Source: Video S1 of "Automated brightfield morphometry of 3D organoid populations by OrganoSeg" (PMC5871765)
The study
The authors built OrganoSeg, software that finds the borders of spheroids and organoids in transmitted-light images of 3D cultures and measures their size, shape and texture. They apply it to breast, mammary, pancreatic and colorectal cultures from several laboratories.

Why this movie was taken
It is an example of running the software on a time-lapse movie of a 3D culture, where material in the gel can lie outside the focal plane. It is a single grayscale transmitted-light panel with no fluorescent marker. The yellow line is not labelled; it is presumably the border drawn by the software, not a stain. The caption does not name the sample. It is probably a mammary tissue fragment supplied by another laboratory, but this is unsure, as are the species, any treatment and the exact contrast method (brightfield, phase or DIC). The movie has 76 frames; the time interval and scale are not given.

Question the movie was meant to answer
How do the size and shape of the cultured structure behave over time, and how closely does the yellow outline match its visible border in each frame?

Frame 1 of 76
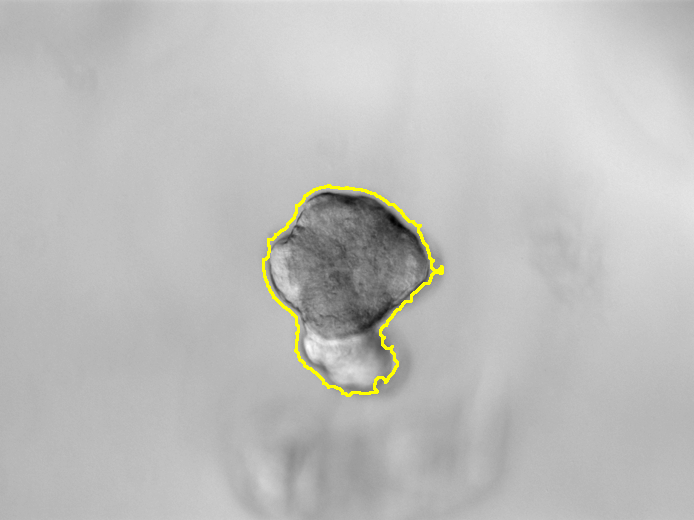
The system is a compact cluster of adherent cells embedded in a 3D gel, probably a mammary epithelial fragment. In mammary organoids studied elsewhere, luminal cells sit inside a contractile basal (myoepithelial) layer held together by cadherin junctions, while integrins grip the surrounding matrix. Such fragments can round up, open or collapse a lumen, or proliferate and push out buds, and each of these changes projected area and contour. The movie asks how this structure's size and shape behave, and whether software can follow its border among blurred neighbours.

At the start, the tissue is already cohesive but not spherical. A dense, light-scattering main body, probably many cells thick, joins a paler lobe through a slight waist, and a smaller pale bulge lies on its flank. The pale parts may be thinner tissue or fluid-filled space; one unlabelled image cannot separate these, nor show whether the lobe is a growing bud or part of the original fragment. The smooth margin suggests surface cells held under tension, with no invading strands visible.

The outline follows both parts with a narrow margin, but adds a small spur at one corner and notches the lobe's soft, probably defocused edge. It excludes the larger blurred structure lying beyond the lobe.

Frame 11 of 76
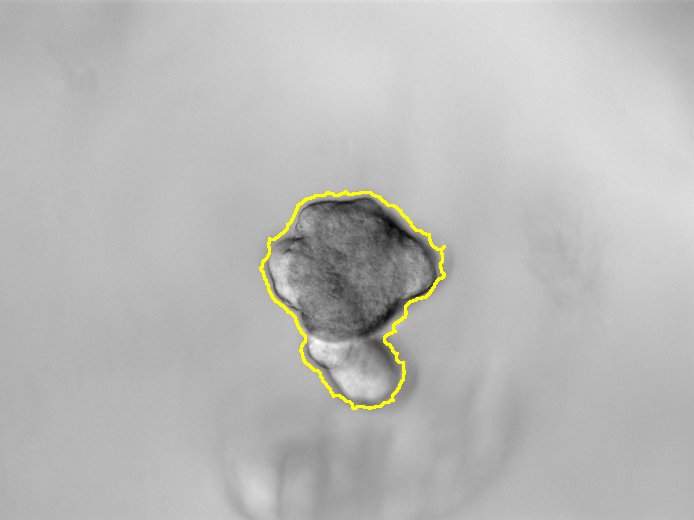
The tissue is becoming more lobed rather than rounding up. The pale lobe lengthens away from the main body and resolves into a small swelling at the neck and a larger rounded tip, while the flank opposite the original pale bulge pushes out into a blunt, paler shoulder with a new concavity beneath it. The far side of the dense body meanwhile flattens and draws in slightly. These shifts build gradually while blurred neighbours stay nearly in place, so they are not simply stage drift.

This could be early budding, in which cells rearrange or divide locally and push outward while tension holds the clefts between bulges. Contraction of the body driving cells or fluid into the lobes, or a slow tilt of the tissue, would look similar. No individual divisions or lumen can be resolved.

The outline now follows the lobe without its deep notch, so part of any measured area gain there is segmentation. Its spur at the shoulder flickers between frames and is not a protrusion.

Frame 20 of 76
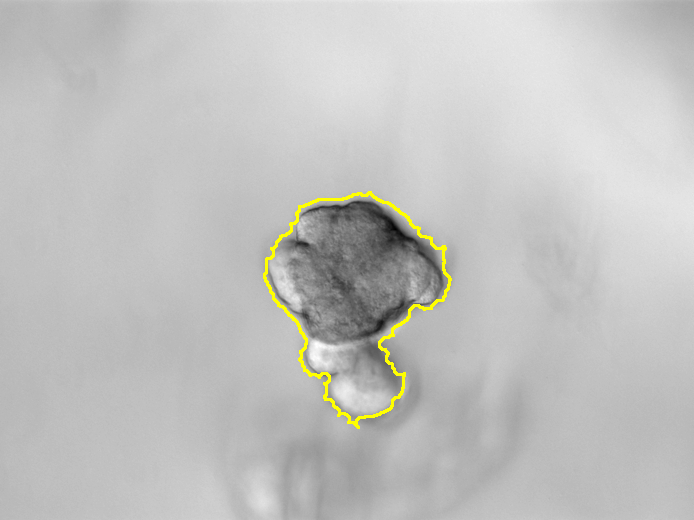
The tissue is dividing its surface into more distinct lobules, which strengthens the reading of local outgrowth over simple rounding. The blunt shoulder has become a pale, knob-like bulge with a crisp border, curling toward the lobe over a deeper undercut. In the lobe, the neck swelling and rounded tip now part at a sharper cleft, and the tip sits clearly farther out, lengthening the lobe by roughly a sixth. A fold between the original pale bulge and the upper body also becomes clearer, while the dense core changes little in size.

Clefts deepening while bulges round up suggest that cells in each bulge are tightly joined, with tension at the folds, perhaps from contractile basal cells. Rearrangement or division could supply the bulges. Because the core does not visibly shrink, wholesale transfer from it looks less likely, though changes in depth remain hidden.

The outline captures the new undercut, but its bites and spurs along the tip's blurred edge vary from frame to frame, making contour roughness there unreliable.

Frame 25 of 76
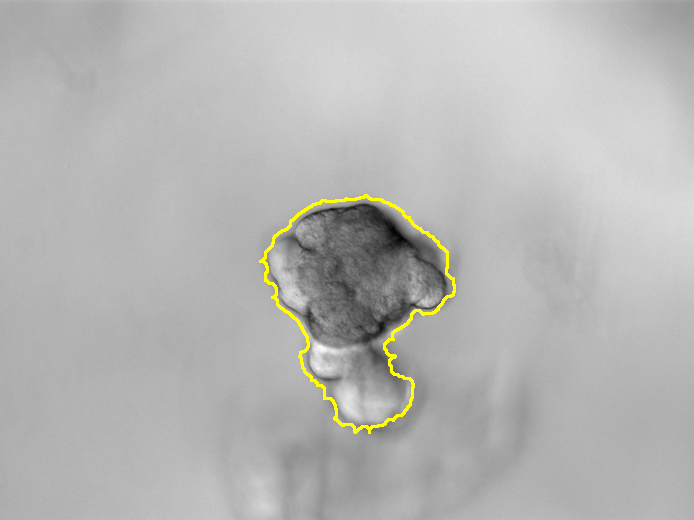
The tissue keeps subdividing its surface into lobules, and this now reaches the dense body itself. The corner above the original pale bulge rounds into a separate knob as the fold beneath it sharpens, the shoulder knob becomes fuller, and creases across the lower core grow more distinct. Overall size barely changes, so over this interval the tissue is mainly reshaping. Local cell rearrangement, with tension holding the folds, fits this best. Division could contribute, and a small change in tilt or focus could sharpen some creases.

The tip of the pale lobe broadens slightly and gains faint crossing lines, mostly from frame 23 on. These may be shallow folds or boundaries between cell groups; they do not establish division or a lumen.

The outline intermittently bites into the cleft between neck and tip, and jumps outward at the tip's side by frame 25, exaggerating its widening. Along the flank above the shoulder it also encloses a dim rim, perhaps out-of-focus tissue, beyond the sharp border.

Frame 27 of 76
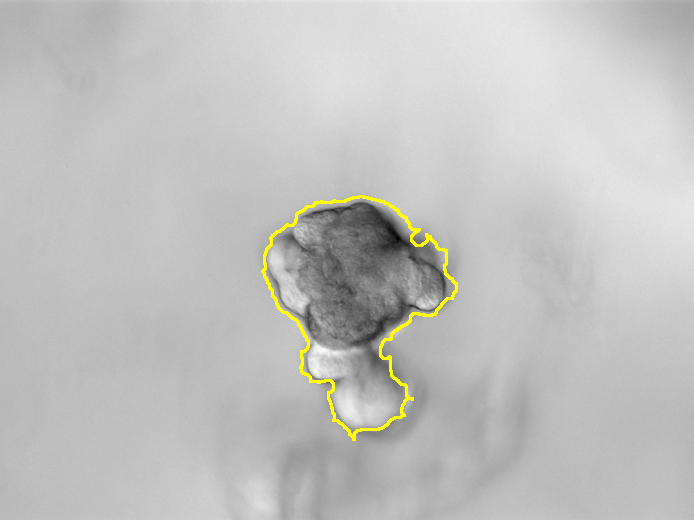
The tissue largely holds its size and lobed architecture, with only slight reshaping over these two frames. The rounded lower part of the dense core stands out a little more from the tissue beside it as the crease between them becomes clearer, and the notch between the upper knob and the original pale bulge also looks slightly deeper. This fits continued local cell rearrangement with tension along the folds, but a small focus change could do the same.

In the pale lobe, the tip looks smoother and rounder. The line running across it is lost, so it was probably a shallow, transient fold or a focus-dependent feature. The line running along its length is fainter but can still be traced, so a fold or boundary between two cell groups there remains open.

The outline now steps sharply into the cleft between neck swelling and tip, a real boundary. It also moves inward at the tip's side, confirming that much of the apparent widening at frame 25 was segmentation. A new curled bite into the dim rim above the shoulder has no matching tissue indentation.

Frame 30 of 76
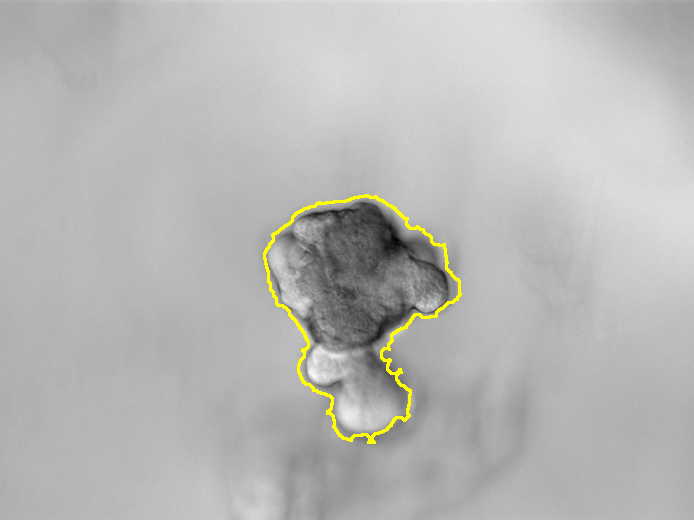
The tissue keeps its overall size while its lobules become more distinct, most clearly in the neck swelling beside the dense core. That swelling changes from a broad, flat-bottomed band into a compact, rounded knob with a crisp lower edge, mostly by frame 29, but stays joined to the rest of the lobe on one side. Its cells are probably tightening their mutual adhesion and surface tension, so this looks more like rounding of existing tissue than growth, although slight movement into focus could sharpen the edge.

The shoulder knob also becomes slightly fuller and reaches a little farther out. Creases along the middle of the core shift, consistent with continued local rearrangement, but no cell can be followed.

The outline loses the curled bite above the shoulder, confirming it was not tissue. It now cuts across the neck-tip cleft just as the swelling rounds, understating real lobulation, while its small hooks on the opposite side of the neck exaggerate roughness.

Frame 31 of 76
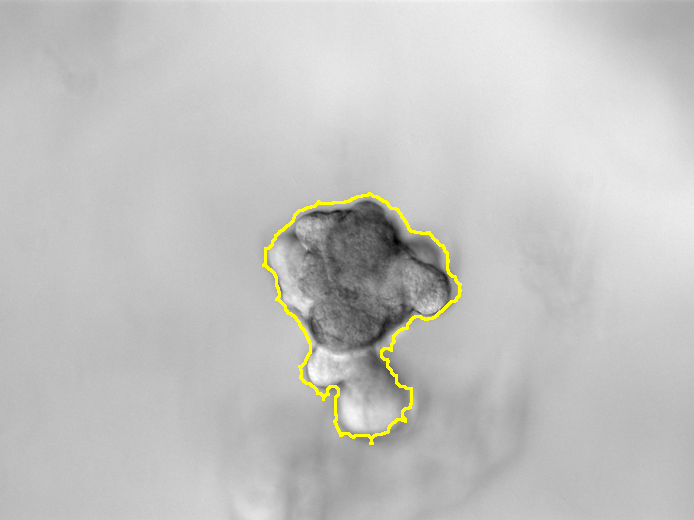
The tissue stays the same size and continues its slow lobular reshaping, with no abrupt event in this single step. The upper core stands out more clearly as a dark, rounded mass, with a pale low cap on the apex beside it, while the shoulder knob reaches slightly farther out and down and the lower core forms a dome against the pale flank. Cells in each lobule are probably still rearranging while adhesion and tension hold the folds between them, though a slight focus shift, or the brighter illumination of this frame, could also sharpen these borders.

The neck swelling is somewhat flatter-bottomed again, without a clear change in size. Its rounding at frame 30 may therefore have been partly reversible shape fluctuation or a focus effect rather than steady compaction.

The outline changes more than the tissue does. It re-enters the neck-tip cleft, recovering a real boundary but adding a hooked loop and spur, and loses most of the hooks on the neck's opposite side. Any jump in measured roughness or lobulation here would mainly reflect segmentation.

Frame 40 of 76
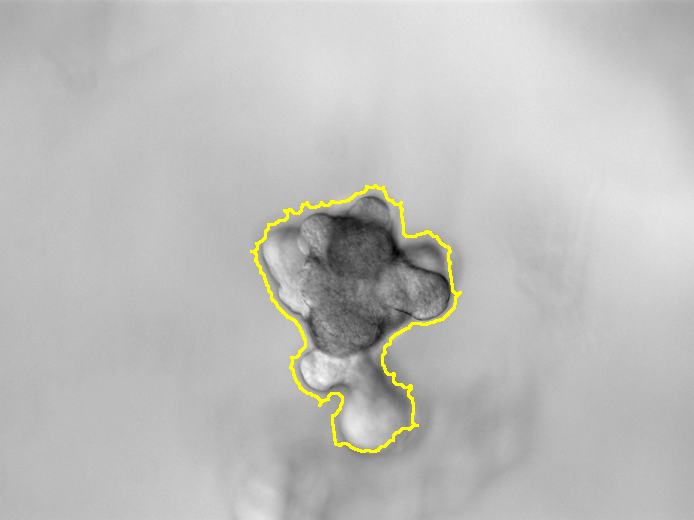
The tissue now extends several lobules outward at once, so its overall reach increases by nearly a tenth along with its lobulation. A low bump at the core's apex gradually becomes a separate pale knob, the shoulder knob grows longer and fuller over a sharp crease, and the pale flank bulge spreads outward. The far lobe also lengthens, becoming a rounded bulb on a narrower stalk, while its neck swelling rounds and protrudes sideways. That rounding now looks sustained, despite the earlier doubt. The dark, round mass in the upper core gains a distinct edge all around, so it is probably a lobule seen end-on, pointing along the viewing direction.

Extension in several directions is hard to explain by drift or a single tilt. Cells are probably rearranging into the buds, perhaps with division, while tension deepens the folds. The middle of the core looks paler, so some thinning there could feed the buds, but depth is hidden. The dim rim above the shoulder now has a rounded profile, so it is probably a defocused lobule.

The outline gains a looser, more jagged margin around the upper tissue from frame 37, exaggerating growth, and bridges the hollow between apex knob and flank. It recovers the neck-tip cleft by frame 39.

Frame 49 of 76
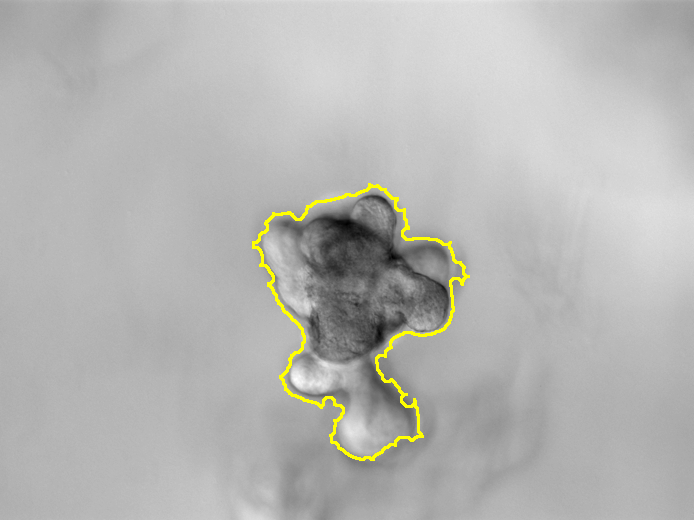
The tissue keeps budding, but unevenly: some lobules extend while others turn or fold back into the body. The apex knob steadily becomes larger and rounder on a clearer base, and the neck swelling stretches sideways into a short finger. The defocused lobule above the shoulder also enlarges and gains a firmer edge, supporting the view that it is real tissue. The shoulder knob, in contrast, stops reaching outward and turns toward the far lobe as its undercut crease softens. The dark round mass in the upper core loses its clean edge and becomes irregular, and the neighbouring upper-corner knob darkens against it, so these two have probably shifted in depth or come to overlap. These opposing changes suggest cells are being redistributed among lobules, perhaps with division.

The far lobe lengthens slightly, and a lengthwise crease is clear again in its tip from about frame 42, close to where a similar line was seen up to frame 35. This may be a recurring fold or an early split, but no lumen can be claimed.

The outline now enters the notch beside the flank bulge but still bridges the hollow near the apex. Its loops and spurs, such as the long one at the tip in frame 45, are transient errors.

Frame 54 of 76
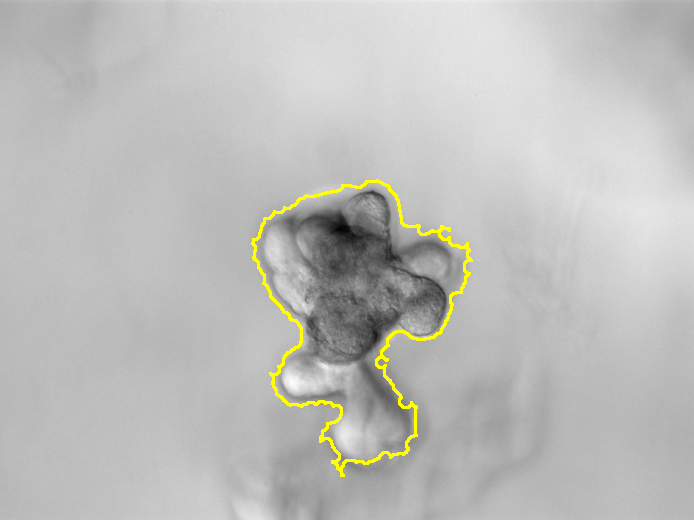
The tissue keeps dividing into rounded lobules with little change in overall reach, so it is still mainly reshaping. The neck swelling extends farther sideways as a blunt finger, while the shoulder knob rounds up above a clearer crease at its base. The pale flank bulge gains a shallow crease that begins to set its upper part off from its lower part. Cells are probably still rearranging within each lobule while adhesion and tension sharpen the folds; division could contribute but cannot be resolved.

At the upper core corner, a paler rounded knob becomes distinct again while the dark mass beside it breaks up into uneven shading, which favours a shift in depth or overlap over loss of the bud. The lengthwise crease in the far lobe persists, favouring a real fold, though not proving a split.

The outline loses most of the flank notch from frame 50, and by frame 54 it bridges the cleft between the defocused lobule and shoulder knob. Both inflate area and hide lobulation: the enclosed area jumps by about a tenth in five frames, while the visible tissue grows far less. The spur beyond the tip has no matching tissue.

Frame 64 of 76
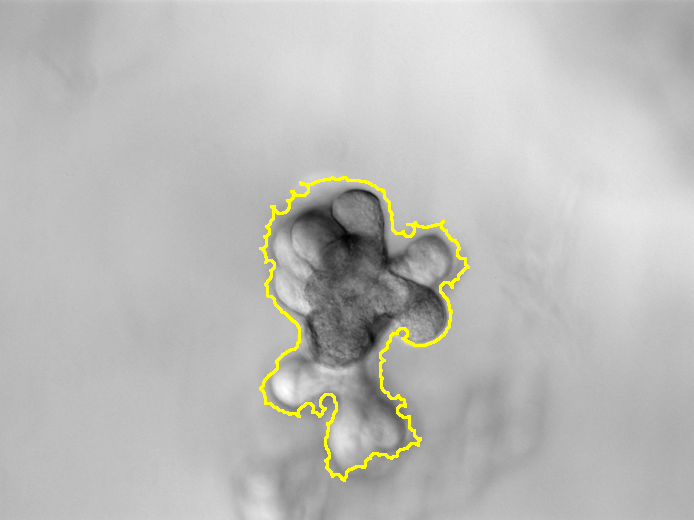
The tissue completes several of its lobules while its overall reach grows only a little, so it now looks like a cluster of rounded buds on a core whose upper part is narrowing. The formerly defocused lobule above the shoulder gradually gains a sharp border and a tapered base, settling that it is real tissue. The upper-corner knob persists and fills out, supporting a stable bud, and the flank bulge separates into stacked upper and lower lobules. The neck finger reaches farther sideways with a rounder end, and a faint line now crosses it behind that end. The far lobe's tip does not clearly widen, but one side of its crease takes on a rounded profile with its own curved rim, which may be an early split.

Cells are probably still sorting into buds while tension narrows their bases; division could add cells unseen. The flank also draws inward as the apex knob shifts toward it, so slight rotation of the upper tissue may contribute.

The outline recovers the cleft between the lobule and shoulder knob, but still bridges the apex hollow loosely. Its scalloped bites at the tip in frame 62 are transient errors.

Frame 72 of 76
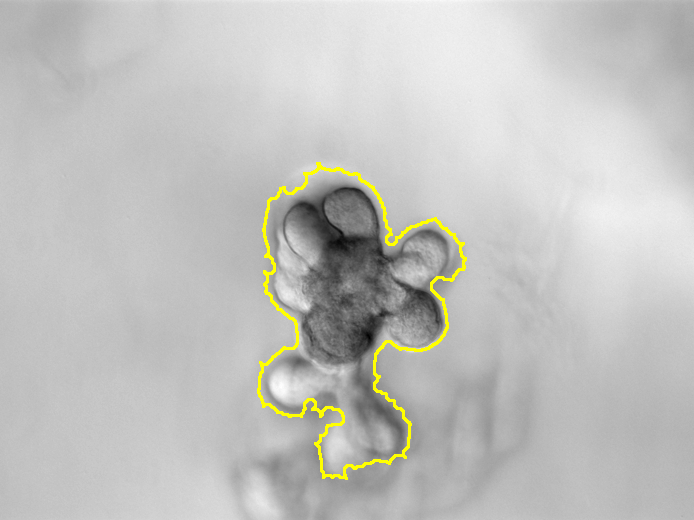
The tissue keeps sharpening the buds it already has, with little change in overall reach. The upper-corner knob changes most: it steadily lengthens into a finger-like lobule, paler as it clears the dark core, and by frame 69 a crisp cleft parts it from the widening apex knob. The lobule above the shoulder broadens, while the shoulder knob rounds over a deeper undercut. Cells are probably still moving into these buds, perhaps with division, while adhesion and tension narrow the bases. The upper knobs also shift slightly toward the flank, so some rotation may help expose the cleft.

In the far lobe, the stalk beside the neck finger looks thinner, and the tip's lengthwise crease darkens, strengthening the case for an early split, though not for a lumen.

The outline follows the shoulder undercut without its earlier hook, but moves farther out above the apex knob, inflating area there, and still bridges the cleft between the two upper knobs. The convoluted bites in the neck-tip cleft at frames 67 and 68 are transient errors.

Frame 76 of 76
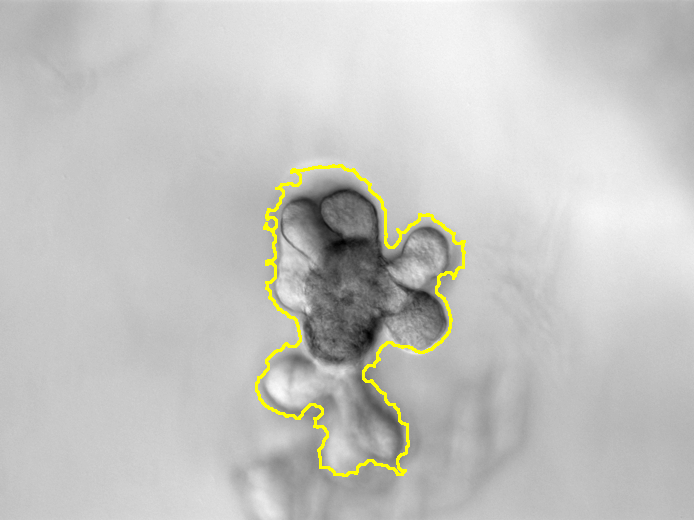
The tissue ends the movie as a cohesive, multi-lobed cluster that is still slowly reshaping, with almost no change in overall reach over these last four frames. The upper-corner knob still broadens over the flank, its crisp edge running farther down across the pale lobules there. The shoulder knob fills out slightly. The dome in the lower core loses its separate crease and blends into a more evenly dark core, so it was not a lasting lobule, or it shifted in depth. The faint line across the neck finger, present since about frame 58, becomes clearer, so a shallow fold there is more likely than a passing shadow.

Over the whole movie, a simple body with one main lobe became many buds while its projected area grew by roughly half, most plausibly by cell rearrangement with tension narrowing the bud bases, perhaps with added cells. Division and any lumen remain unresolved.

The outline follows the constriction below the core more tightly, but still encloses a shaded band beyond the apex knob's sharp edge, probably defocus around the tissue, and bridges the cleft between the upper knobs. Its deep bite into the far lobe at frame 75 vanishes by frame 76, so it was an error.

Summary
The tissue is a cohesive cell cluster, probably a mammary epithelial fragment, that grows in outline and turns a simple body into many rounded buds. Adhesion probably holds the cells of each bud together while tension narrows its base; contractile basal cells could supply it, although in mammary organoids budding under FGF2 they do not fully cover the branches (PMC10805323). At frame 1 the tissue is a dense body with one pale lobe and a small flank bulge. By frames 11–25 the lobe lengthens and divides into a neck swelling and tip, and a shoulder knob and creases form on the body. Between frames 31 and 40 an apex knob appears, a dark round mass stands out in the upper core, and several lobules extend together. From frames 49 to 64 the neck swelling becomes a finger, and a blurred lobule above the shoulder sharpens into real tissue. By frames 72–76 the upper-corner knob has lengthened and a cleft parts it from the apex knob; reshaping continues to the end. Some features fade, such as the upper-core mass by frame 54 and the dome in the lower core. Cell rearrangement probably shapes the buds. In mammary organoids, blocking proliferation prevents bud initiation, but not continued branching once buds have formed (PMC12746711). Here division, lumen formation and tissue depth cannot be resolved.

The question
The movie answers partly. Shape change is clear: the cluster becomes multi-lobed (compare frames 1, 31, 54 and 76). Size also increases: traced along its visible edge, the tissue gains roughly 55% in projected area, spread over the whole movie, and about 40% in length, some three fifths of it by frame 40. The far lobe about doubles in length. Without a scale, interval or depth, neither growth rate nor volume follows.

The outline tracks the overall form and excludes blurred neighbours. It is close around the main body in frame 1 and the shoulder undercut in frame 76. It always keeps a margin, enclosing about a quarter more area than the visible tissue in the first 31 frames and about a third more late on, as it bridges the apex hollow in frame 54 and takes in a shaded band above the apex in frame 76. Spurs and bites vary between frames, so area and especially roughness are less reliable than gross shape.

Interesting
The buds end at similar sizes: apex knob, lobule, shoulder knob and neck finger are all close to a fifth of the cluster's length across in frame 76. A preferred bud size could arise from tissue tension or local signalling. Confidence is moderate, from one projection. Measure buds in 3D across many organoids, then inhibit myosin or growth-factor signalling.

The upper part of the dense core narrows to about half its early width as the buds enlarge, clearest between frames 31 and 76, while the lower part does not. Core cells may move into buds, although thinning, clearing or rotation could look similar. Confidence in the upper narrowing is moderate, in the cause low. Photoconvert core cells, follow them in 3D and compare with division blocked.

A lengthwise line in the far lobe's tip is visible from about frames 22 to 35, fades, then returns as a crease from frame 42 and persists, with one half gaining its own curved rim by frame 64. It could be an early tip split, as known in branching mammary tissue (PMC10112963), or a fold or lumen edge. Confidence is low to moderate. Image membranes and apical markers in 3D for longer, and test whether softer or stiffer gel changes it.

